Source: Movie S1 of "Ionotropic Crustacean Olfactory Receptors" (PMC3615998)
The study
The authors look for the receptor molecules used by olfactory receptor neurons (ORNs) of Panulirus argus, and use calcium imaging to test how these neurons respond to odorants.

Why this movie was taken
It shows one cluster of ORNs imaged in situ, in a single annulus cut from the antennular filament, with cuticle removed to expose the cell bodies. Cells are loaded with the calcium indicator Fluo-4 AM (brighter when calcium rises). Pseudocolour shows relative change in fluorescence after background correction, not cell anatomy; dark blue is little or no change, and other colours are presumably larger change (no colour scale given). The stimulus is TET, an aqueous extract of marine fish food (complex odour mixture, about 0.2 mg/ml), in 1 s pulses to the sensilla. Companion movies use single odorants. Single panel; printed clock runs 0.0 to 67.2 s, about 1.2 s per frame. A short subtitle should mark stimulus application. No scale bar stated.

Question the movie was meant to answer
Does calcium change in cells of this cluster around odour application, and if so in how many, where, and with what time course?

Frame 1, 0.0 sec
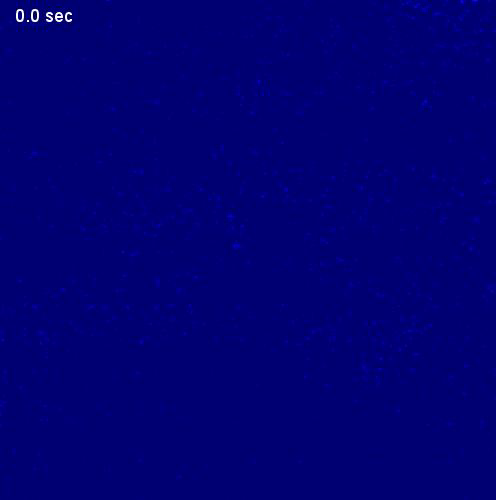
The cells here are olfactory receptor neurons in one annulus of the lobster's antennular filament, with their somata exposed by removing cuticle. In spiny lobsters, each aesthetasc sensillum is typically served by a cluster of a few hundred bipolar neurons. Each neuron sends a dendrite into the hair, where odorants meet receptors on its outer branches, and an axon to the brain. Receptor activation opens cation channels and depolarises the cell. Calcium can then rise in the soma, probably through voltage-gated channels and perhaps also from internal stores, and Fluo-4 reports that rise at some distance from where the odour is detected. Because TET is a mixture, it could recruit neurons with different receptors. The experiment asks how many somata respond, whether they are grouped or scattered, and how quickly they recover. Some lobster receptor neurons also burst without odour, so timing relative to the pulse will matter.

At this moment the cluster is at baseline: no soma-sized calcium rise stands out, and the faint scattered specks are no stronger than expected from noise. Since the display shows only change, resting neurons are invisible; the dark field means steady calcium, not absent cells or calcium-free cytoplasm. A single frame cannot rule out spontaneous activity.

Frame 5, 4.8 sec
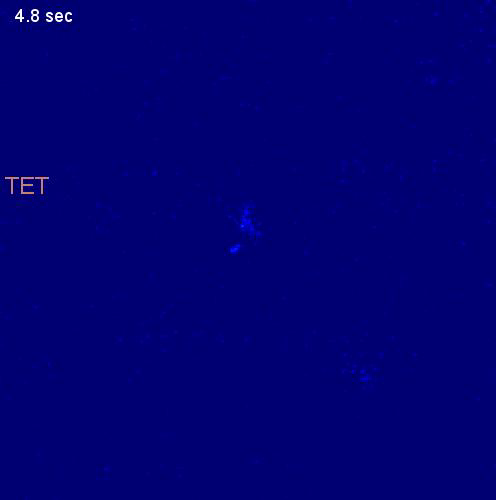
At least one neuron near the middle of the cluster is starting to raise its calcium just as TET is marked. A soma-sized patch, absent at 3.6 s, appears in the same frame as the label. A fainter patch, deeper in the cluster and well away from it, may be a second cell but barely exceeds noise. Onset within one 1.2 s frame fits odour-driven depolarisation, which in lobster ORNs typically develops within a fraction of a second. A spontaneous burst would look the same so far, especially as the label doesn't fix when odour reached the dendrites. Most of the cluster remains at baseline.

A tiny spot beside the main patch brightened by 2.4 s, before the label, so TET did not start it. It keeps the same position from 0.0 s, so I was wrong to treat every early speck as noise. It is smaller than the new patch, so it could be local spontaneous calcium activity in part of a neuron, or dye-bright material shifting slightly.

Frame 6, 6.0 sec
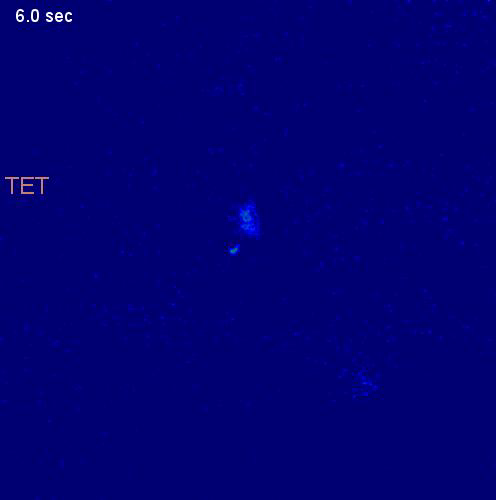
The first neuron's calcium is still climbing and now fills a compact, soma-sized area, where at 4.8 s there was only a ragged patch. A rise lasting more than one frame suggests that calcium is entering faster than the cell can pump it out or store it. Probably the receptor current is driving a spike train, with each spike admitting calcium through voltage-gated channels, so the soma signal builds more slowly than the odour response itself. Without a scale, two overlapping somata remain possible.

The distant patch, still weak, persists in the same place, which makes a second responding neuron more likely than noise. Its separation from the first would suit scattered recruitment.

The tiny neighbouring spot has also strengthened and now shows the strongest local change. TET did not start it but may have boosted it; continuing spontaneous activity or slight movement could do the same. No wider recruitment is visible: most of the cluster stays at baseline.

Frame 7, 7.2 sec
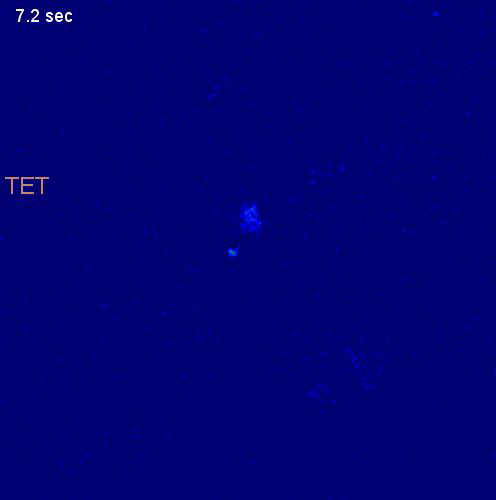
The first neuron's calcium has stopped climbing and may be starting to fall: its signal still fills the same soma-sized area, but the strongest part seen at 6.0 s has weakened. If the drop continues, calcium entry has fallen behind clearance, probably because the spike train is slowing as the 1 s pulse ends or the receptors adapt, while pumps and exchangers remove calcium. One weaker frame could still be flicker. The TET label has now lasted longer than a 1 s pulse, so it can't be used to time odour offset.

The distant signal hasn't built up as the first neuron's did. It is weaker and broken into faint patches around its earlier place, with another to one side. Several weakly responding somata are possible, but my case for a distinct second neuron is now weaker.

The tiny spot stays strong while its neighbour weakens, suggesting a separate source. Most of the cluster remains at baseline.

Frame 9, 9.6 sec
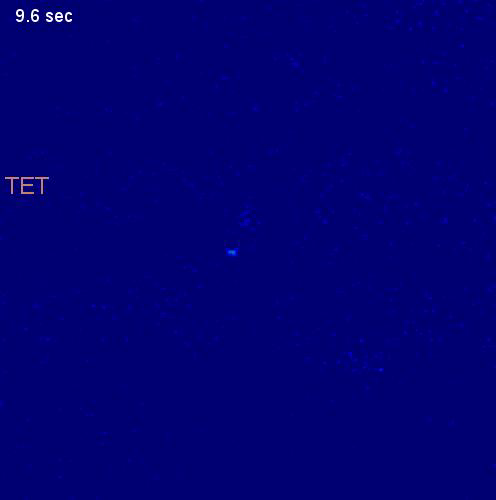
The first neuron is recovering: its calcium drops sharply between 7.2 and 8.4 s, leaving only a small, broken remnant of the soma signal by 9.6 s. The decline at 7.2 s was therefore real, not flicker. The rise took one to two frames and most of the fall about two, so the transient is nearly over within 4 s of its onset. Calcium entry has probably mostly stopped as firing ended, while membrane pumps, exchangers and internal stores clear the rest. Fluo-4 itself binds calcium and may stretch this tail. Such a brief transient suits a 1 s pulse, but a spontaneous burst could match it; responses locked to later pulses would separate the two.

The tiny spot has dimmed since 7.2 s but outlasts the soma signal, strengthening the case for a separate source. The distant patches stay near noise and keep changing pattern, so they don't establish a second responder. No further neurons are clearly recruited.

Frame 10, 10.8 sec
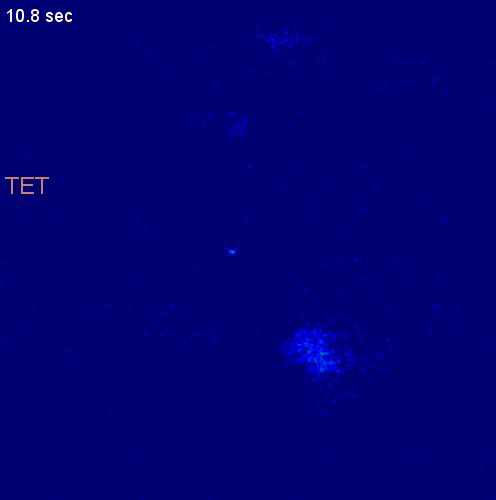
A second, larger calcium rise has begun deeper in the cluster, just as the first neuron's soma signal fades into noise. Within one frame it fills an area several times wider than the earlier remnant. Its irregular, lobed outline suggests several neighbouring somata, though one out-of-focus cell could also spread its signal. It only partly overlaps the faint patches seen there at 9.6 s, so they need not be the same cells.

Two weaker patches appear far away at the same moment. If they persist, near-simultaneous onset in separate places would suggest a shared trigger, probably TET. Yet this is 6 s after the label appeared, slow for receptor neurons. Odour may have reached the dendrites late, in which case the first transient was perhaps a spontaneous burst; alternatively, these are delayed responses or bursts of their own. That weakens my earlier link between the first neuron's onset and the pulse.

The tiny spot persists, unaffected by this recruitment.

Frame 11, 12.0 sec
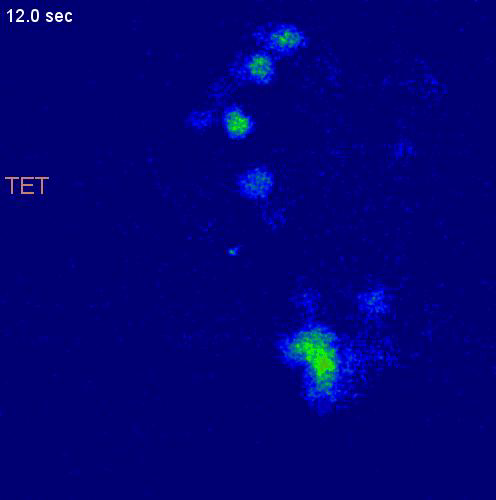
At least six neurons are now raising calcium together. Both weak patches from 10.8 s have grown into compact, soma-sized signals, and two more rounded somata and another near the large group have appeared within one frame. Several fainter patches may be further responders or out-of-focus cells. The large group has also strengthened and lengthened, which suits several adjoining somata.

Near-synchronous onset in separated cells makes independent spontaneous bursts unlikely and points to a shared trigger, most probably TET. Companion movies of what appears to be the same cluster support this: with other odorants and a label at the same 4.8 s, their first responses also begin near 12 s. The lag therefore probably lies in delivery or labelling, and the first neuron's transient at 4.8 s was probably not odour-driven. No soma-sized signal has returned beside the tiny spot, so that neuron has not clearly joined in.

Responders are scattered among silent neighbours, as expected if neurons differ in receptors or sensitivity. Unequal strengths could also reflect depth, dye loading or slightly different onsets.

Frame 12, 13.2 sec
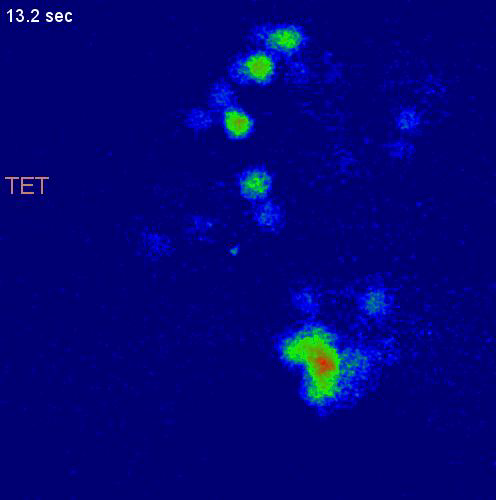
Calcium is still building in every clear responder, and recruitment has widened to about a dozen soma-sized signals. The compact somata have strengthened with little change in outline, so each cell is probably accumulating its own calcium as firing continues; nothing suggests a wave passing from cell to cell. The large group now peaks where two lobes meet, either in one strongly active neuron or where overlapping somata add their light. Its weaker flank has also strengthened, perhaps another cell out of focus.

Several patches that were barely visible at 12.0 s, including those next to the middle and upper responders, are now rounded enough to be somata. New weak signals have also appeared on both sides of the cluster. These late cells may be less sensitive, receive odour later, or simply have taken longer to rise above noise.

This shared, continuing rise strengthens the case for TET as the trigger. The tiny spot does not grow with it, so it is probably not odour-driven.

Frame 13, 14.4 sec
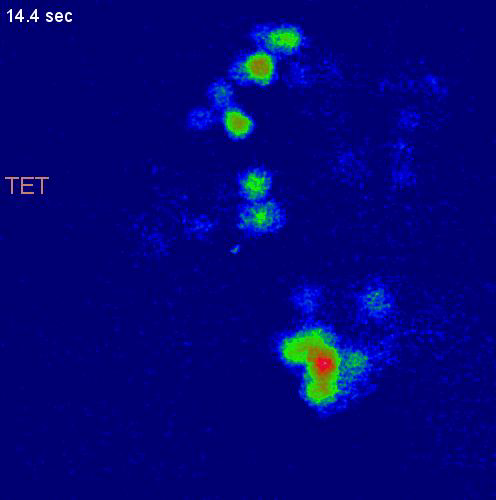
The responders are no longer moving in step: some neurons are still gaining calcium while others have nearly levelled off. The large group's peak and the second soma of the upper row strengthen within nearly fixed outlines, so entry still exceeds clearance there. The top and middle responders and the compact soma below the upper row gain little, probably because clearance now nearly matches entry as their firing slows or adapts.

The sharpest rise is beside the late riser just below the middle responder. The signal there spreads toward the tiny spot, into the place where the first neuron had its transient at 4.8–7.2 s and which was still dark at 13.2 s. So the first neuron has probably become active again, overlapping the late riser. Odour could have driven it, or this could be another burst of its own; lobster bursting neurons respond to brief odour in a phase-dependent way (PMC3325939). The late riser itself climbs more modestly, as does the weak neuron between the upper somata. Such late rises suit different receptors or sensitivities, or odour reaching some dendrites later.

The faint signals along both sides fluctuate rather than build together, so my count of about a dozen responders stays approximate. The tiny spot still does not follow the response.

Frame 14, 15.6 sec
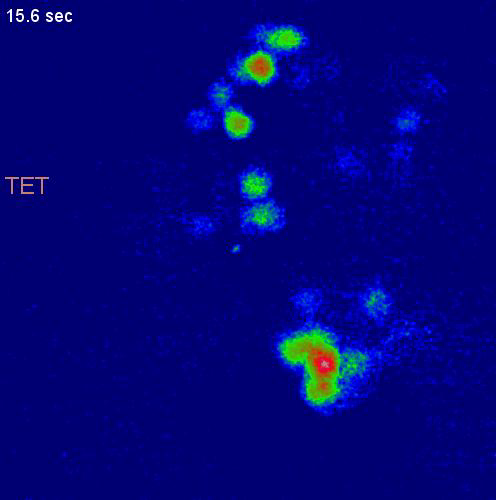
The response is nearing its plateau, with only the strongest neurons still clearly gaining calcium. The second upper soma and the large group's core strengthen further. Within that group the lower lobe now has its own peak, separate from the core, and the upper lobe rises too, which supports at least three adjoining somata rather than one blurred cell. The middle pair holds nearly steady, including the place where the first neuron joined in, and the top responder is nearly flat.

Entry has outpaced clearance for almost 5 s in some cells, well beyond a 1 s pulse and longer than the first neuron's initial rise. Probably odour lingers around the dendrites or firing outlasts it; slow calcium spread into the soma could add to this.

One weak signal on the far side has become compact and soma-sized, so it is probably a real responder that had hovered near noise. Others there stay diffuse or fade. The tiny spot is unchanged.

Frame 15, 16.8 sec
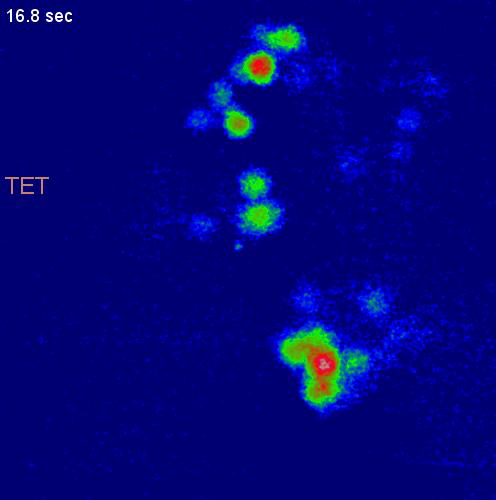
Calcium is still rising in a few neurons while most of the responders hold steady, so the cells are reaching their plateaus at different times. The second upper soma strengthens again and the large group's core widens slightly, so entry still beats clearance there more than 5 s after the shared onset. At the lower site of the middle pair the first neuron climbs most and the late riser beside it more modestly, so their joint signal fills a fuller, rounder area. Renewed firing in the first neuron probably drives this step. The middle responder, the top responder and the compact soma below the upper row change little, probably because firing there has slowed enough for clearance to match entry.

The far-side soma keeps its outline but weakens slightly, perhaps an early decline, though one frame can't exclude flicker. No new neuron is clearly recruited, which suggests the responding set is nearly complete. The tiny spot dims and shifts slightly, which would suit mobile dye-bright material better than activity fixed in one cell.

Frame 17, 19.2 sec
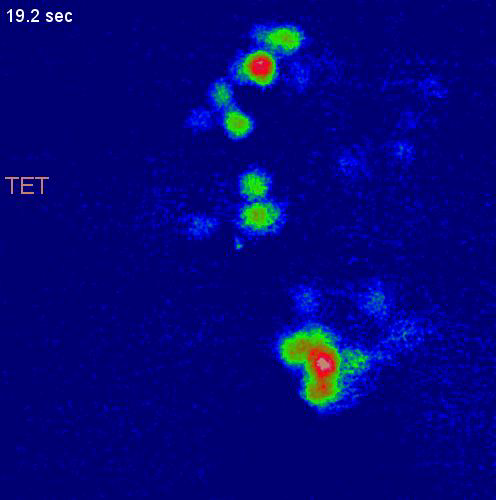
The response has reached a broad plateau, with most neurons holding calcium high some 8 s after the shared onset. The second upper soma and the large group's core still gain slightly, so entry barely exceeds clearance there. At the lower site of the middle pair the first neuron peaks near 18.0 s and then eases while the late riser beside it holds, as expected if two overlapping cells fire independently. The compact soma below the upper row weakens a little by 19.2 s, perhaps the first strong responder to turn down.

The far-side soma fades in both frames and is nearly gone, so its decline at 16.8 s was real. Its neighbours keep their signals, so recovery runs cell by cell; that neuron probably fired briefly or weakly.

Such a long plateau after a 1 s pulse suggests lingering odour, prolonged firing or slow clearance, perhaps stretched by Fluo-4's own buffering; soma calcium alone can't separate these. No new neuron clearly joins. The tiny spot has crept about a third of a soma's width since 9.6 s while nearby somata stayed put, so mobile dye-bright material remains the better reading.

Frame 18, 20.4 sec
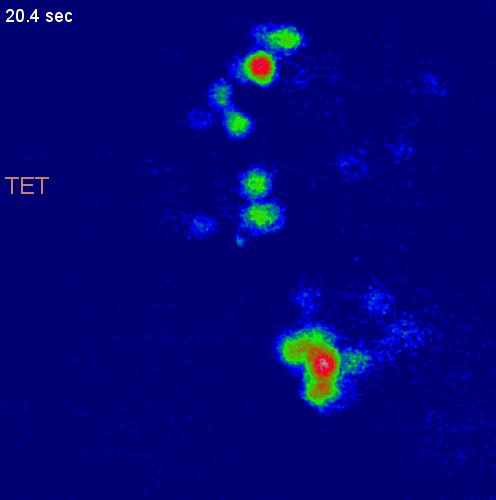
Calcium is starting to fall in several responders, so the plateau is probably giving way to recovery about 10 s after the shared onset. The compact soma below the upper row loses its strongest centre, continuing the decline noted by 19.2 s, and the top responder weakens too. Clearance now seems to exceed entry in these cells, probably as firing wanes. At the lower site of the middle pair most of the loss is in the first neuron, whose second bout of activity is fading, while the late riser beside it falls only slightly. The second upper soma and the large group's core stop gaining and their peaks shrink slightly, which may be their turning point.

Many weak signals fade together and the background is also quieter, so part of this drop could be a frame-wide shift in brightness. Yet the upper neuron of the middle pair holds or gains slightly, which a uniform shift wouldn't explain and which suits recovery at each cell's own pace. No new neuron joins.

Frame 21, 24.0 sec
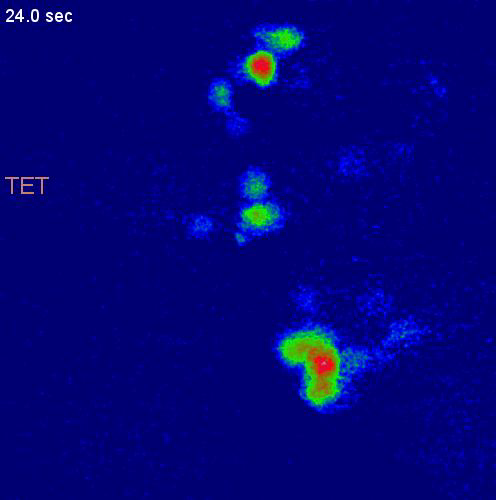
Recovery is now clearly cell by cell. The compact soma below the upper row loses calcium in every frame and is weak by 24.0 s, so clearance there takes only about 5 s once entry drops. The upper neuron of the middle pair declines too, but more slowly, from 21.6 s on. Meanwhile, the second upper soma and the large group's core stay high, with the group's lower lobe easing slightly. If other neurons clear calcium as fast, these plateaus need continuing entry, probably from prolonged firing, rather than slow clearance alone. Lingering odour could still contribute, though cells would have to differ in sensitivity or adaptation.

The first neuron rises again. Its side of the lower middle signal dips to 21.6 s, then strengthens at 22.8 and 24.0 s past its 20.4 s level, while the overlapping late riser stays roughly level. The combined peak therefore sits off-centre, toward the tiny spot. A second peak about 6 s after the one at 18.0 s suits repeated bursting better than a single sustained odour response. No new neuron clearly joins.

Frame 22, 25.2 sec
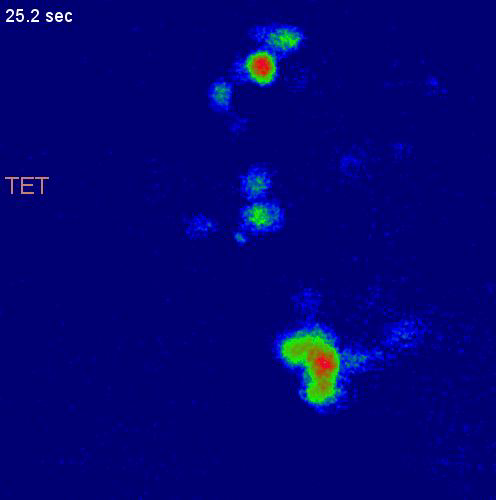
Recovery continues unevenly. The first neuron, overlapping the lower middle responder, loses calcium fastest: the strong centre there disappears within one frame while the combined outline barely changes. Its rise by 24.0 s was therefore a short burst, although a change this small could also include flicker. The late riser beside it drops less. The upper neuron of the middle pair keeps declining, and the compact soma below the upper row is now almost lost in noise.

The second upper soma and the large group's core remain high, but their peaks narrow slightly and the group's two outer lobes ease. Calcium entry there may at last be falling below clearance. The background and faint far-side signals are also quieter, so part of this drop may be frame-wide. The left-hand soma of the upper row changes little, however, so a uniform dimming doesn't explain everything. No new neuron joins, and the tiny spot persists.

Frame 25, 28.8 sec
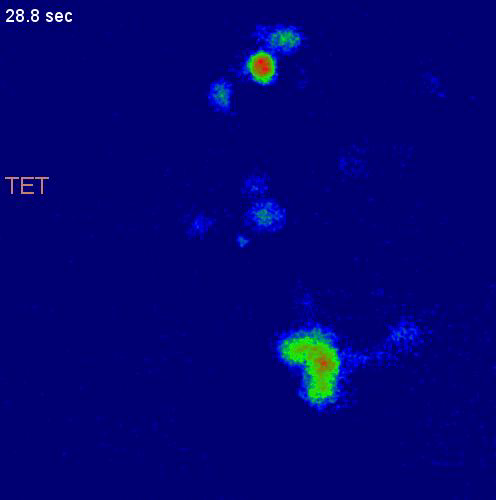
The large group has now clearly turned to recovery about 18 s after the shared onset, so clearance exceeds calcium entry even in one of the most persistent responders. Its core weakens frame by frame, and the lower lobe and the flank also fade, confirming the decline suspected at 25.2 s. The upper lobe falls less, as expected if the lobes are separate somata.

The upper neuron of the middle pair keeps losing calcium and is now weak. It has taken about 8 s to fall this far, slower than the soma below the upper row, now lost. Cells therefore differ in clearance, residual firing or both. Below it, the first neuron's side drops steeply while the late riser beside it is nearly as strong as at 25.2 s, so the burst has ended over a slower odour response.

The second upper soma eases only slightly and the left-hand soma barely changes, which again argues against uniform dimming. Sustained firing probably maintains calcium there, though a nearly saturated dye could hide some decline in the stronger cell. A weak strand between the flank and a faint neighbour might be a neurite or blurred somata. No new neuron joins.

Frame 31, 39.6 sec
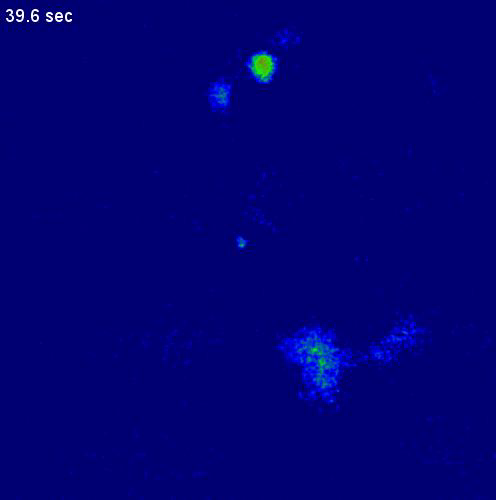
Most responders are returning to baseline, but the middle pair shows new activity. The upper neuron rebounds briefly at 30.0 s and is lost by 34.8 s. The first neuron, overlapping the lower one, has another, larger transient: it climbs from 30.0 s, peaks near 32.4 s, weakens by 34.8 s and is almost at noise by 39.6 s. The gain is centred where its 4.8–7.2 s transient was, while the late riser beside it stays nearly level to 34.8 s. The large group and the upper row don't rise with it, which argues against fresh odour and suits a burst of its own. This frame sits where 36.0 s belongs but is stamped 39.6 s, so the steep drop after 34.8 s spans nearly 5 s, not one frame.

The large group falls steadily to a weak, patchy remnant, and the top responder is nearly lost. The second upper soma falls only slowly to 34.8 s and is still strong, though reduced, at 39.6 s, about 29 s after the shared onset; its plateau is finally giving way as entry drops below clearance. The left-hand soma declines only slightly.

The weak strand and its neighbour persist as the large group fades, so they aren't just its blur; a neurite or weakly active somata remain possible. The tiny spot also persists.

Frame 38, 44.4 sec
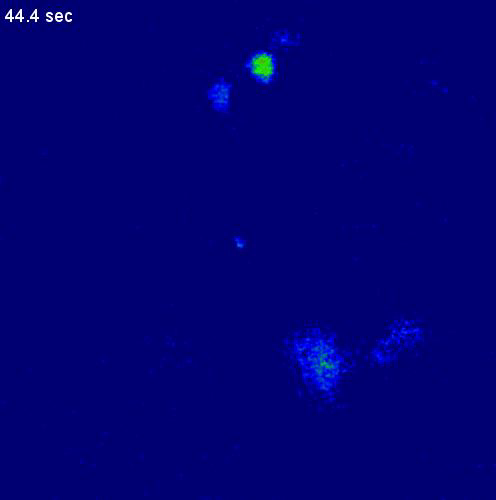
The cluster is mostly quiet again, with only a few neurons still holding raised calcium about 34 s after the shared onset. The second upper soma loses its highest core by 42.0 s but stays by far the strongest, with almost the same outline. Such a slow fall suggests residual firing or odour still offsets much of its clearance. The left-hand soma eases a little.

The large group drops most up to 40.8 s and then slows, mainly losing its upper lobe. This slowing is expected when pumps and exchangers work on a shrinking calcium excess, though the first drop may include frame-wide dimming, since weak signals elsewhere fall too. The frames stamped 37.2 and 38.4 s look brighter than the out-of-order 39.6 s frame before them, but in clock order the decline is smooth and nothing rebounds. The middle pair is silent by 40.8 s, so the first neuron's transient has ended without another burst.

The link to the group's faint neighbour breaks up while the neighbour itself holds. This favours one or more separate, weakly active somata over a neurite. The tiny spot has dimmed but remains.

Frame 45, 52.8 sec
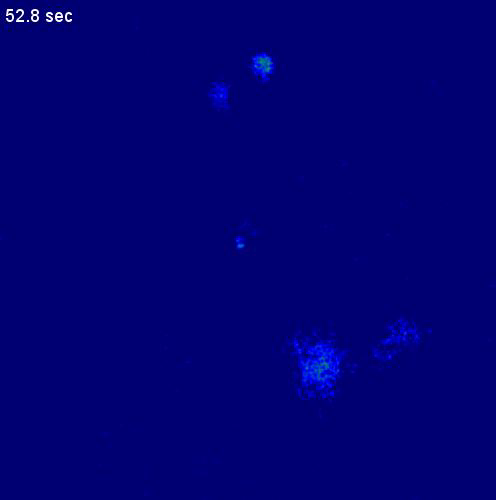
The most persistent responder, the second upper soma, is now losing calcium steadily, about 42 s after the shared onset. From 46.8 s its core shrinks in most frames, leaving a weaker, speckled signal within a smaller outline. The fall is slow: it takes about 8 s, whereas the compact soma below the upper row passed through the same signal range in 2 to 3 s. Waning residual firing, slower clearance or both could stretch this tail, and soma calcium alone can't say which. Dye saturation is unlikely to explain it, since the signal is now well below its peak.

The large group behaves differently: it barely declines until 50.4 s, then loses more of its upper lobe while its core lingers. Weak residual firing or slow clearance could hold such a tail. Its neighbour stays weak and dims only at the end, as the left-hand soma eases; the top responder is gone.

The tiny spot remains. Faint specks beside it at 52.8 s, near the first neuron, barely exceed noise, but could be the start of another burst if they grow.

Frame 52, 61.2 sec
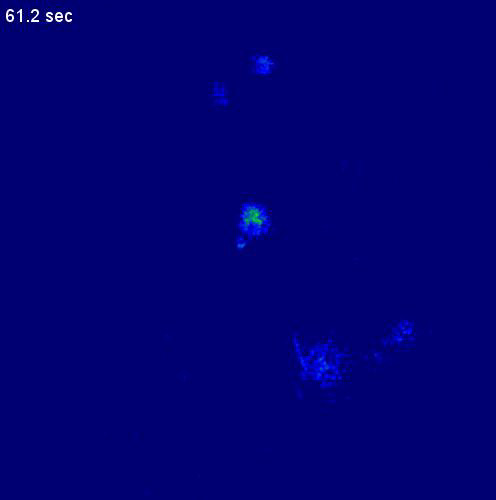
The first neuron appears to be bursting again, with no new TET label: a soma-sized calcium rise returns beside the tiny spot, where that cell's earlier transients occurred. It climbs from 54.0 s, peaks near 55.2 s and fades partly by 57.6 s, then a stronger transient peaks at 60.0 s and is already falling at 61.2 s. The faint specks at 52.8 s were therefore probably its onset. Calcium had not returned to baseline between the two peaks, so some of the second is carried-over load, but its climb from 57.6 s still needs new entry, probably from another burst of spikes.

Each rise is brief, like the first neuron's early transient, and no other cell joins. This suits a spontaneously bursting receptor neuron, a type known in lobsters (PMC3325939), and supports my doubt that TET caused the 4.8 s event. The cell had been quiet since about 40 s, after bursts that overlapped the odour response, so its rhythm is irregular; whether odour altered it can't be told here.

The odour responders meanwhile keep recovering: the second upper soma is now weak, the left-hand soma nearly gone and the large group a patchy remnant.

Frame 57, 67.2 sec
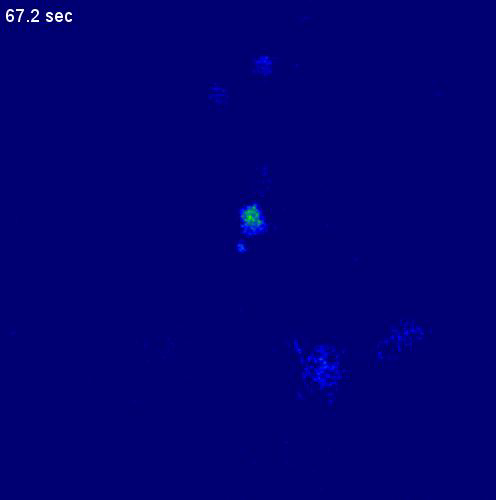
The spontaneously active neuron keeps bursting to the end of the movie while the odour responders settle. The fall seen at 61.2 s did not continue: calcium rises again at 62.4 s, peaks sharply at 64.8 s and declines by 67.2 s without reaching baseline. New spikes probably admit calcium before pumps and exchangers clear the last load, so transients build on one another. Peaks near 55.2, 60.0 and 64.8 s suggest a rhythm of about 5 s, though three peaks are few and the cell's earlier peaks were further apart. Calcium oscillations in lobster receptor neurons average about 0.16 per second, with a wide range (PMC3325939), so this rate is ordinary. Such neurons are thought to encode the time between odour encounters (PMC7224200).

The large group and its neighbour also brighten slightly at 64.8 s, but so weakly that frame-wide flicker could explain it; synchronised bursting isn't shown. The large group remains patchy and both upper somata are weak, about 56 s after the shared onset. So, after TET, scattered neurons rose together but recovered separately, some within seconds and others not quite by the end.

